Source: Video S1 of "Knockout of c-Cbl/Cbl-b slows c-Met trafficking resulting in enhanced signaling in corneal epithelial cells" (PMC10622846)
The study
The authors use CRISPR-Cas9 in immortalized human corneal epithelial cells (hTCEpi) to remove the E3 ubiquitin ligases c-Cbl and Cbl-b, and test what these do in the response of the c-Met receptor to its ligand, hepatocyte growth factor (HGF).

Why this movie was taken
It belongs to the in vitro wound healing assay. Cells were grown around 2 mm silicone plugs to about 95% confluency and serum starved; removing a plug left a round cell-free area. Cells were either control (Cas9 only) or double knockout (c-Cbl and Cbl-b), each without or with 50 ng/ml HGF. There are four videos; neither the caption nor the frames say which condition this one shows, so cell line and treatment are unsure. Single-panel brightfield, 4x objective, no fluorescent marker; one image every 15 min for 24 h. The yellow clock reads hours:minutes, from 0:00 to 24:00. Scale bar 500 µm.

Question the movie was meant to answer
What happens to the cell-free area and the cells around it over 24 h, and at what pace?

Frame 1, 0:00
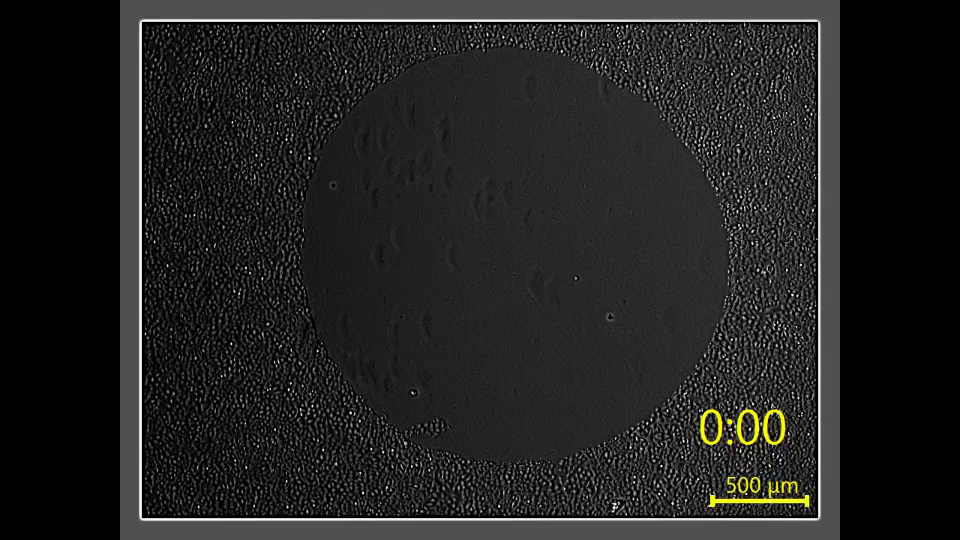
The corneal epithelial cells form a near-confluent sheet that grew up against a silicone plug and stopped there. With the plug gone, they border a round bare area about 2.2 mm across by the scale bar, close to the plug's 2 mm. The plug excluded cells and did not scrape them away, so the rim cells are probably little damaged; what they have gained is a free edge and open substrate.

In corneal epithelium generally, such an edge prompts cells to extend lamellipodia and crawl inward, while cell-cell junctions pull followers along. HGF drives this by activating c-Met, which signals through pathways such as Erk and Akt to promote motility. c-Cbl and Cbl-b normally ubiquitylate active c-Met and send it for degradation, so losing them could prolong the signal. The experiment asks whether that alters closure; this movie's genotype and HGF status are unknown.

At this moment migration has not visibly begun. The margin is smooth and almost circular, small refractile cells are packed right up to it, and no broad protrusions can be resolved at 4x. One small cluster of cells juts inside the lower rim, probably cells that slipped under the plug or a piece of sheet displaced on its removal. Otherwise the bare area holds only a few isolated specks, so closure must come from the rim.

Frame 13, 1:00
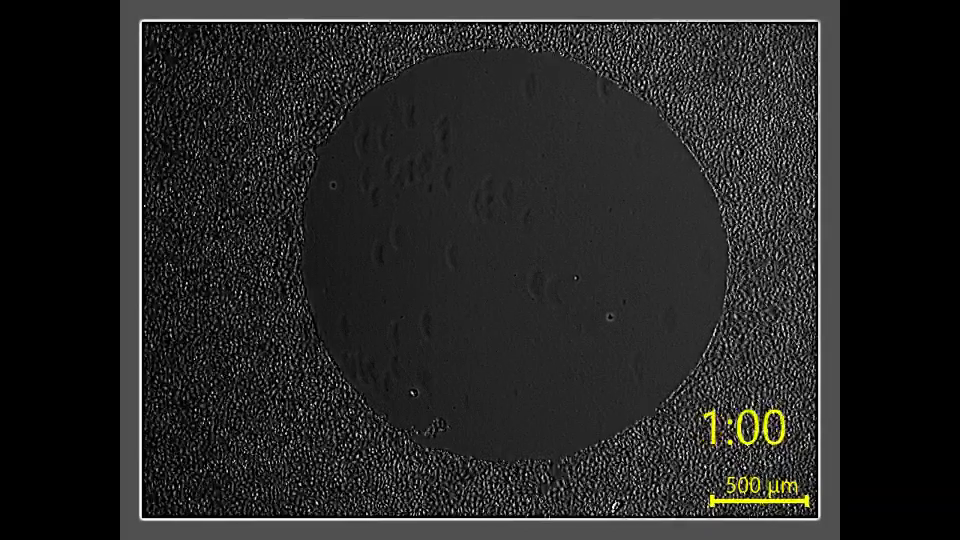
The rim cells seem to be reorganising their new free edge before they move: over this first hour the bare area keeps its full 2.2 mm width, with no net advance beyond roughly 10-20 µm. The margin that was beaded with individual rounded cells becomes more continuous, and by 1:00 a thin bright line follows its lower right arc. There the edge cells have probably flattened and aligned, either starting short lamellipodia or tightening a shared contractile edge. An actomyosin cable of that kind occurs in other epithelial gaps, but brightfield cannot show it here.

Across the sheet, cells lose many of their bright, rounded profiles and look more closely joined, consistent with spreading after handling and medium change, although a focus shift could contribute. The cluster inside the lower rim draws into a more compact clump instead of spreading, so it is not seeding closure. A pause of at least an hour fits time needed for polarisation and adhesion assembly, and does not reveal genotype or HGF status.

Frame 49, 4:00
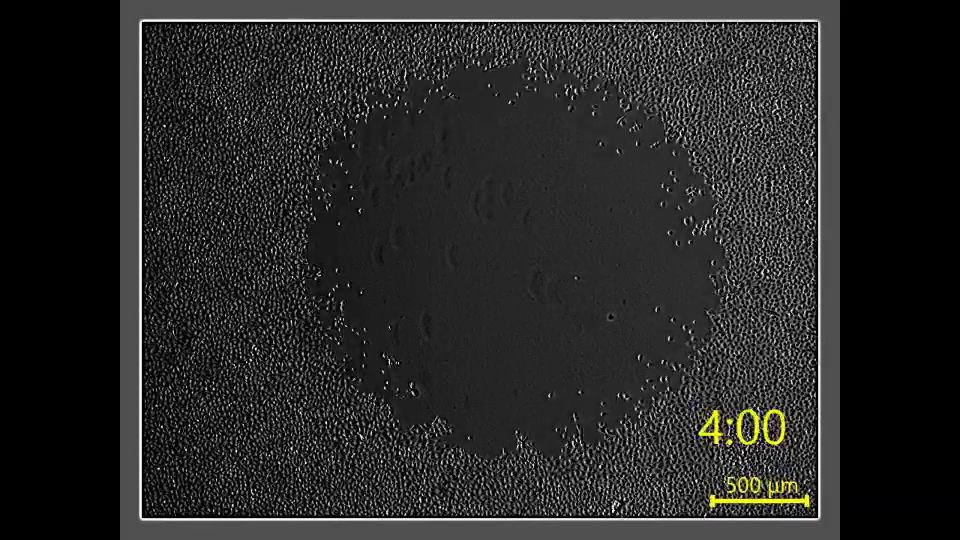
The corneal epithelial cells have switched from waiting to invading, and the first movers leave largely as individuals. The rim stays smooth until about 2:00, with at most some 10 µm of advance, so the lag lasts about two hours. Around 2:30 single cells break through along the upper, right and lower sides, and over the next half hour along the left, replacing the bright line with a ragged margin. By 4:00 the leaders are roughly 200-300 µm inside the original edge. Separate cells move at a median of about 170 µm per hour, and nearly nine in ten of their steps point inward, which argues for crawling and against drifting shed cells.

The continuous sheet follows slowly in short tongues, mostly advancing only tens of micrometres, and it has swallowed the clump at the lower rim. Leaders probably gained Rac-driven lamellipodia and traction faster than their junctions could hold them, though thin contacts could be invisible at 4x. HGF scatters other epithelial cells through c-Met (PMC2764384), but the paper's other three wells also release single cells, and the design implies that some of them lack HGF. Detachment alone therefore does not reveal treatment; autocrine EGFR signalling is another possible drive.

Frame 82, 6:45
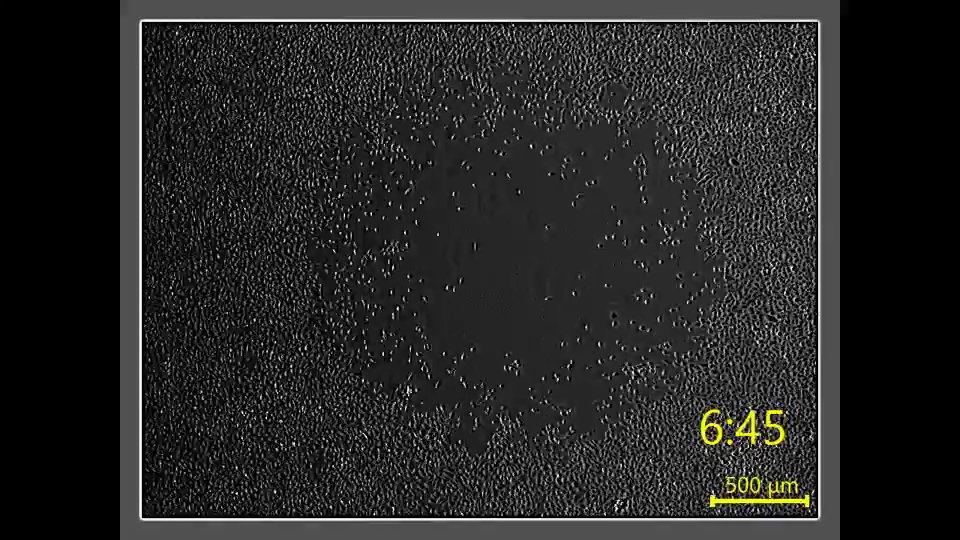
The corneal epithelial cells have turned a few breakaways into a mass invasion: from 4:00 to 6:45 cells keep detaching around the whole rim, so the thin scatter becomes a broad belt of hundreds of separate cells. Coverage grows fastest here, by about 0.3 mm² per hour, and roughly 40% of the original bare area is now occupied. The sparse front has moved about 400 µm inward, leaving a core of roughly 0.7-0.9 mm that only a handful of pioneers have entered, the deepest about 200 µm from the centre. The separate cells still step at about 170 µm per hour, mostly inward, which supports active crawling, probably kept directional by crowding behind and open substrate ahead.

The sheet lags and is uneven. Along the lower rim dense tongues advance perhaps 100-200 µm, while part of the right margin barely moves even as cells pour past it. Cells behind the edge look more elongated and loosely packed, suggesting weaker cohesion reaches back into the sheet. Emigration from this reservoir probably supplies the belt, since this is fast for proliferation after serum starvation. HGF/c-Met signalling could sustain such scattering, but the paper's other wells scatter too, at different paces, so scattering alone cannot identify the treatment or the genotype.

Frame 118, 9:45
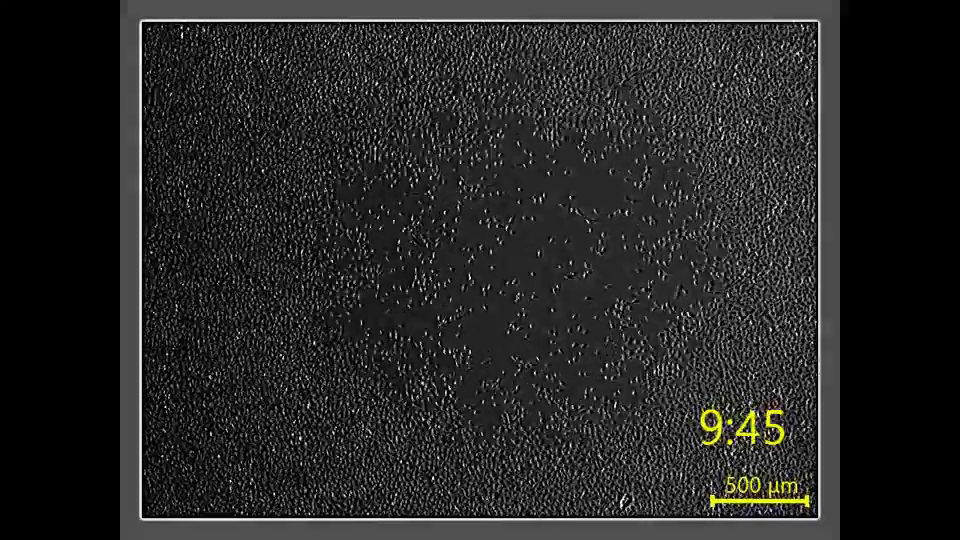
The corneal epithelial cells have now crossed the whole wound as separate migrants, so closure shifts from a front invading open space to a scattered population filling in. The first vanguards reach the centre between about 7:30 and 8:00, and from then on cells from opposite sides intermingle there while the last wide openings are broken up. By 9:45 only irregular gaps remain, the largest about 300 µm long, and about 60% of the original bare area is occupied. Separate cells step at about 150 µm per hour until 8:15 and about 140 afterwards, with a weaker inward bias, so motility falls only slightly while direction begins to loosen.

Cells meeting in the centre stay dispersed rather than knitting into islands, so probably contact does not yet outcompete whatever keeps them apart. A few cells stretch out or trail thin strands, perhaps retraction fibres or residual junction tethers, hinting that separation is incomplete.

Behind them the sheet gains ground, most at the lower right, where its dense edge advances roughly 200 µm; the right margin still lags. Treatment and genotype remain open.

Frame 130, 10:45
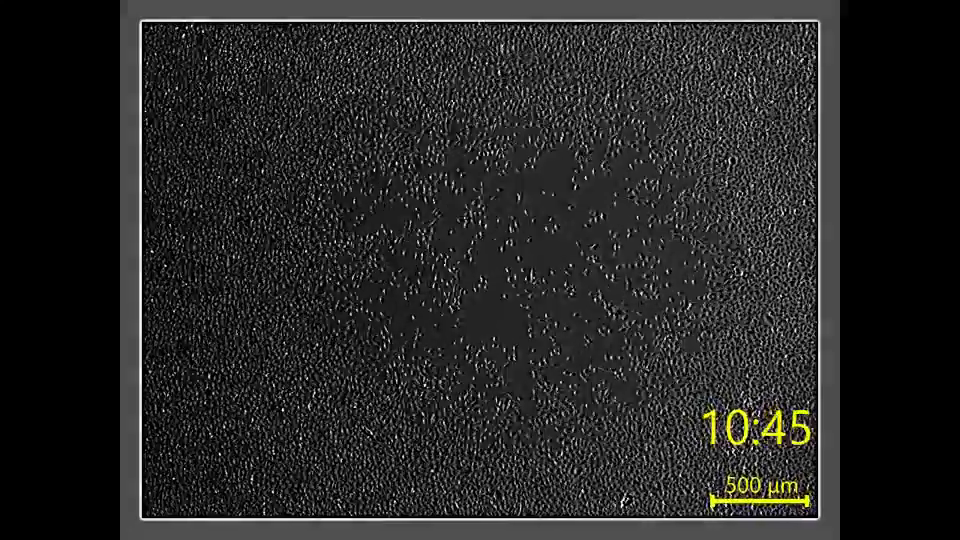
The corneal epithelial cells keep adding coverage at an undiminished pace while they rearrange: bare ground falls by about 15% over this hour, some 0.2 mm², much as in the hour before. The gain comes in many small pieces, because gaps shrink in one place while others persist or shift, and an opening roughly 300 µm wide still lies low in the centre. With cells now on every side, the contrast between crowding behind and open space ahead has weakened, so paths are probably less directed. Most interior cells still look small and separate, so filling probably depends on new arrivals more than on spreading.

New arrivals come unevenly. The belt on the left thickens as its boundary with the sheet blurs, whereas the right sheet edge hardly moves and keeps an open patch between itself and the migrants ahead. A hole about 100 µm across opens within the lower right sheet around 10:00 and is still there at 10:45. Cells there probably moved on faster than neighbours replaced them, so even dense regions can lose coverage. Treatment and genotype remain unresolved.

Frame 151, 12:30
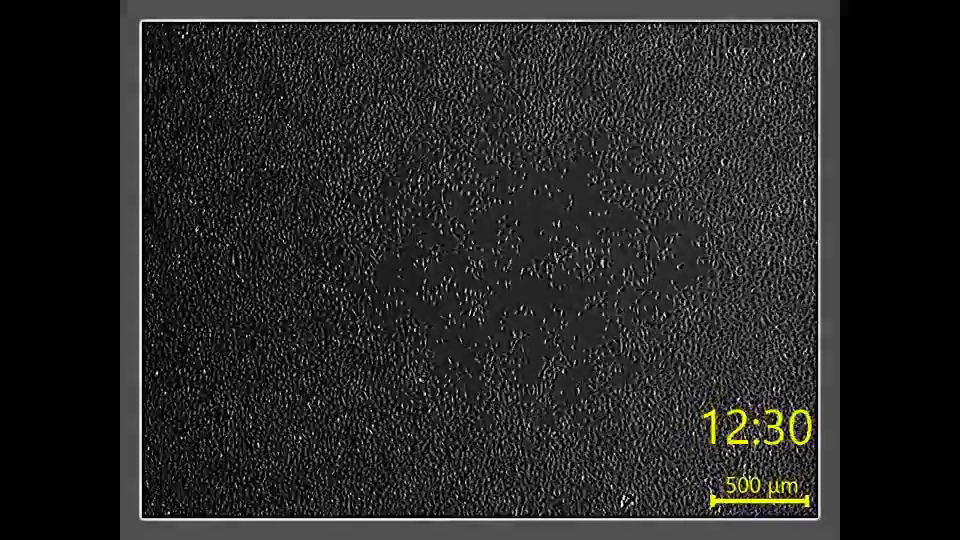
The corneal epithelial cells now close the wound mainly from behind: the dense population catches up with its scattered vanguard, so the sparse interior shrinks from about 1.9 mm to roughly 1.7 mm wide and from about 1.5 to 1.3 mm high. Bare ground falls from about 1.2 to 0.9 mm², still at some 0.2 mm² per hour. The advance is clearest at the lower right, where packed cells push some 150-250 µm inward. Many are elongated with slits between them, so this looks more like a crowded, loosely joined stream than a tight sheet, probably combining new arrivals with migrants packing together.

The small hole in the lower right sheet fills by about 11:30, some 1.5 h after it opened. The 300 µm opening low in the centre shifts toward the lower left as cells advance on one side and leave the other, and by about 12:15 migrants have bridged it; smaller gaps open elsewhere.

Central cells stay mostly separate and keep rearranging, so motility persists without obvious re-epithelialisation. An open pocket beside the right margin shows that supply is still uneven. Dispersal lasting beyond 12 h would fit sustained HGF/c-Met signalling, but it cannot separate added ligand, Cbl loss or neither.

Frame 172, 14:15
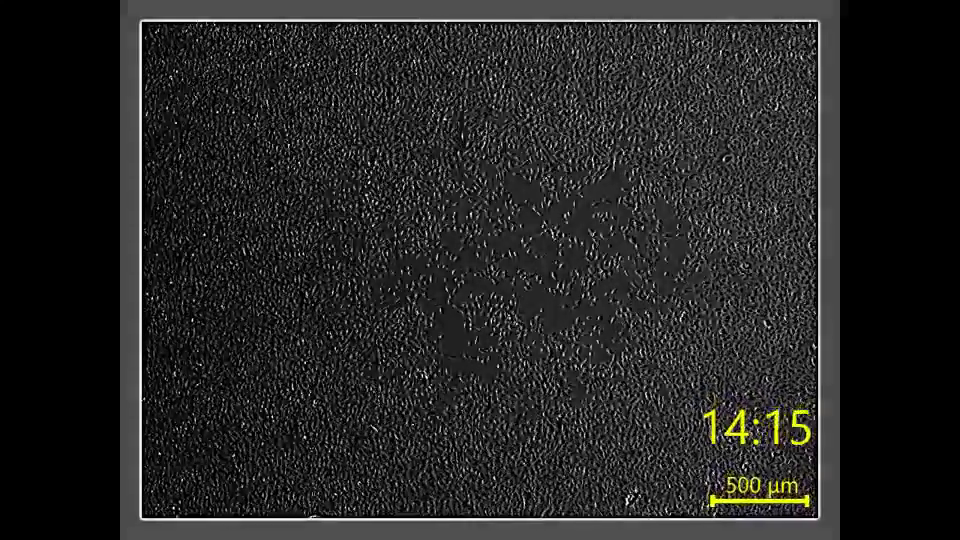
The corneal epithelial cells go on closing the wound by packing in from behind, at a slower pace than the first migrants crossed it. The sparse interior contracts to about 1.5 mm wide and 1.1-1.2 mm high, and bare ground falls from about 0.9 to 0.6 mm². Dense cells advance most from the upper and lower sides, perhaps 100-200 µm in 1.75 h, while the pocket by the right margin shifts little. A dense front can probably move only as fast as crowded cells find room, so its pace reflects supply and packing as well as single-cell motility.

Inside, coverage is still reversible. At the lower left, ground that migrants had only thinly bridged at 12:30, at the end of the shifted low opening, clears again around 13:00 into a gap of roughly 200-300 µm that persists, so cells there left faster than others replaced them. Elsewhere migrants line up in short, loose strands around the gaps. These could be early re-adhesion or simply crowding; junctions cannot be seen here. Cells rearrange without settling into a sheet, so cohesion still looks low, but genotype and treatment remain open.

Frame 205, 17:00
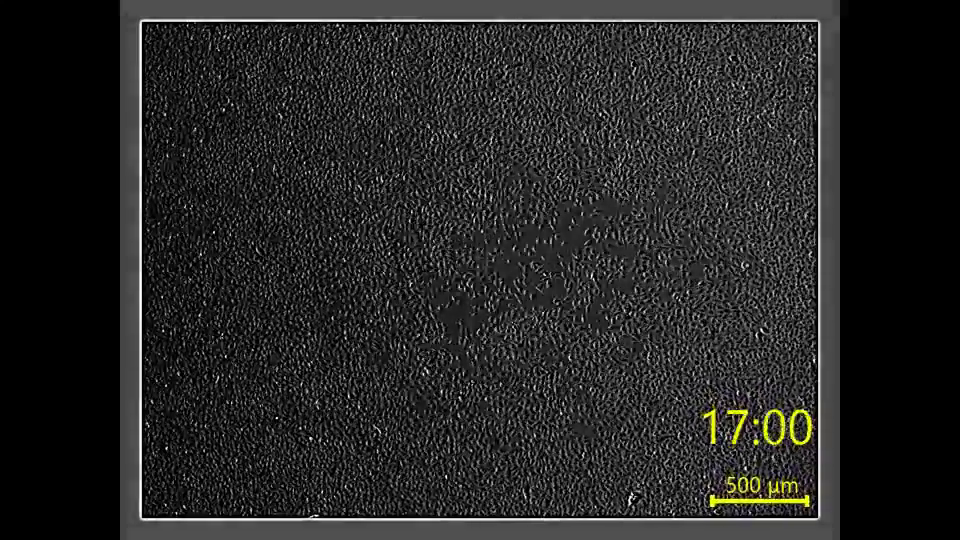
The corneal epithelial cells are now dividing the remaining wound into small pockets, as dense crowds close in and migrants bridge what is left. The sparse interior contracts to roughly 1.1 mm by 0.9 mm, bare ground falls from about 0.6 to 0.2 mm², and few gaps exceed 150-200 µm. The lower side advances about 150 µm in 2.75 h, well below the first migrants' speed. The left and right flanks draw in about twice as far as their pockets fill. The lagging right pocket finally breaks up as cells thread through it, so supply there was delayed, not absent. The lower-left gap also splits and shrinks.

Small holes up to about 100 µm across appear by 17:00 within the already dense population below the wound. Cells there probably moved apart faster than neighbours filled in, as expected if the crowd is spreading thinner to supply the centre and cohesion remains loose. Elongated cells align in short streams between gaps, which crowding alone could produce. Motility is still evident at 17 h, but it identifies neither HGF treatment nor genotype; any contribution from division cannot be judged here.

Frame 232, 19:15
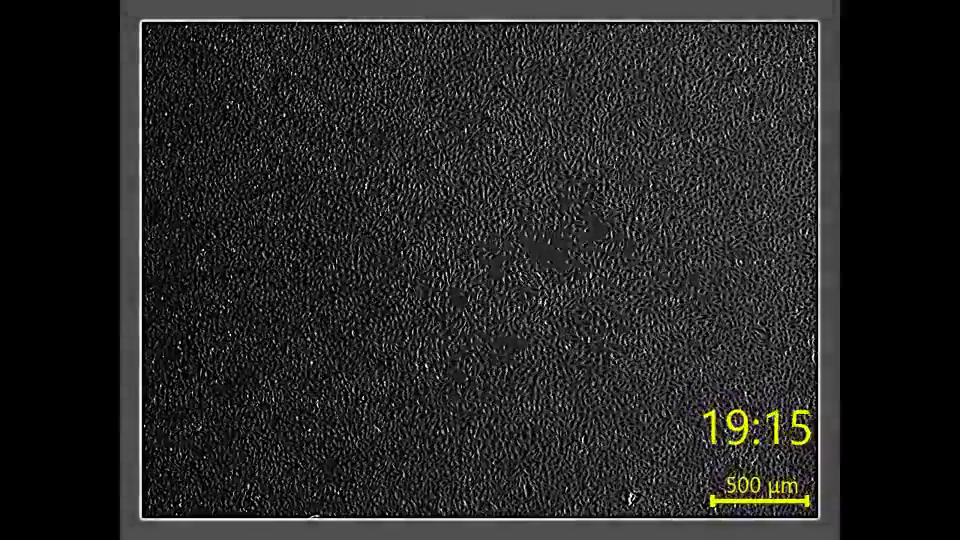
The corneal epithelial cells have nearly closed the wound by filling its last pockets one after another, and one open region is left above its centre. Pockets on the right fill first, largely by about 18:00, and the lower-left gap shrinks to a remnant under 100 µm wide by 18:45. What remains is a group of gaps about 0.8 mm wide and 0.5 mm high, the largest roughly 200-250 µm across. This group outlasts the other pockets, probably because it is far from dense suppliers and its bordering cells exchange places faster than they add coverage.

The small holes below the wound fill at different times, one within about 45 minutes and the one to its left only by about 18:30, so they were passing fluctuations in a mobile crowd and not evidence of lasting thinning. Another loose patch, about 150 µm across, opens below the centre around 18:45, so coverage is still reversible.

Elongated cells line up in streams around the gaps, but crowding alone could align them. High coverage here does not yet mean restored junctions, and genotype and HGF status remain open.

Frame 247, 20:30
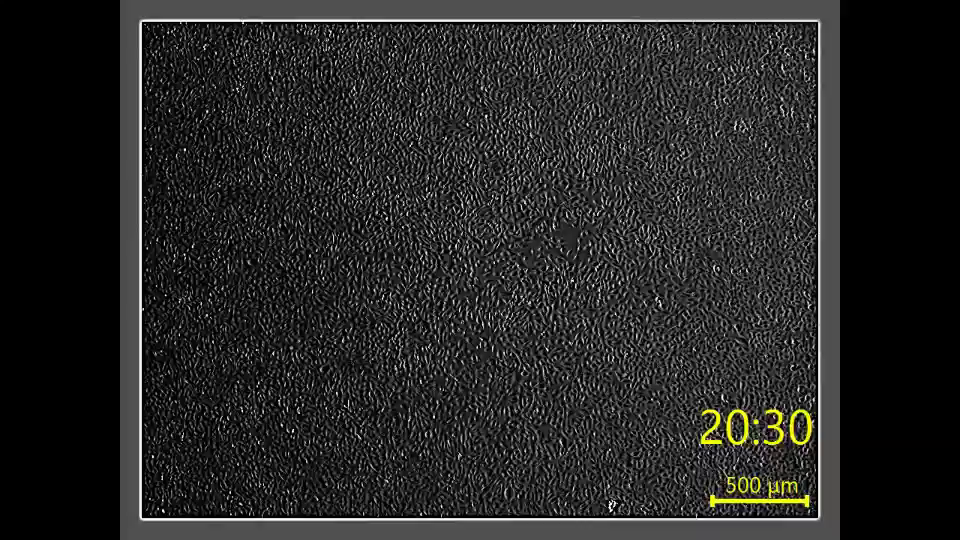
The corneal epithelial cells are closing the last opening by invading it from its borders and splitting it up. The largest gap, 200-250 µm across at 19:15, shrinks from about 19:45 and is broken into slivers by 20:30. Its smaller upper-right neighbour is now the main opening, roughly 150 µm across. The larger gap went first, so neither size nor distance from dense suppliers can alone set the order; local cell exchange probably matters as well. The whole field jumps by about 120 µm just before 20:30, debris included, so the gap's apparent displacement is not migration.

The loose patch below the centre fills to narrow slits between cells, another sign that these openings are transient. Around the last gap cells remain elongated and distinct, so the wound is almost covered but still looks like a crowd, with no evidence that a cohesive sheet has been rebuilt. Genotype and HGF status remain open.

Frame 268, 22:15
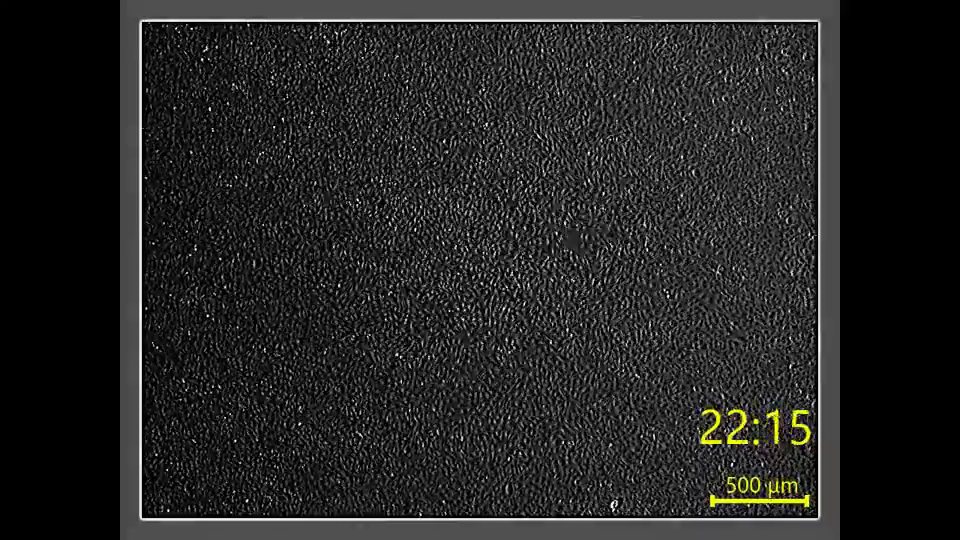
The corneal epithelial cells have nearly finished covering the wound, but they fill its last opening slowly. The slivers beside it disappear over the first hour or so, leaving one main gap. That gap keeps roughly its 150 µm width until about 21:30, then narrows to about 110 µm by 22:15. Its borders therefore advance only about 10-20 µm per hour on average, roughly a tenth of the first migrants' speed, and its edge stays irregular, with no sign of a smooth, purse-string-like rim.

Crowding has probably left bordering cells little room or directional drive, whereas some earlier small holes filled in under an hour; a locally less adhesive patch of substrate is another possibility. A slit-like gap under 100 µm long, out to the right, persists throughout this interval, so coverage is still incomplete there too.

Cells look shorter and more tightly packed by 22:15, which may mean rising density, though a focus change could produce it. Restored junctions remain unproven, and genotype and HGF status stay open.

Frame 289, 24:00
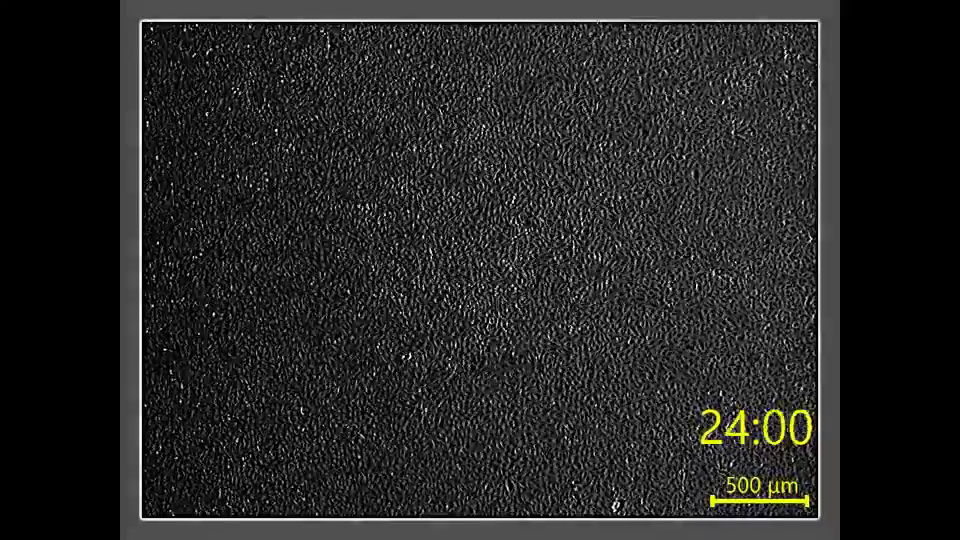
The corneal epithelial cells complete coverage of the wound: the last main gap, about 110 µm wide at 22:15, shrinks to a sliver by 22:45 and is essentially gone by 23:00. Its borders thus close at roughly 45 µm per hour, several times faster than before, so neither crowding nor a poorly adhesive patch was a lasting barrier. A few cells entering such a small space are probably enough to fill it.

Slits of a few tens of micrometres still come and go nearby after 23:00, and the slit to the right fades by about 23:45. By 24:00 only slits between cells, about 30 µm or less, can be made out at 4x, and the former wound blends into its surroundings as short, closely packed cells.

Overall, a lag of about two hours gave way to scattered cells that reached the centre by about 8 h, then some 15 h of filling in, with coverage growing steadily until about 12:30 and more slowly as the open ground ran out. Scattering by itself does not reveal HGF treatment, since all four wells of the paper show it, and this movie alone cannot establish genotype or restored junctions.

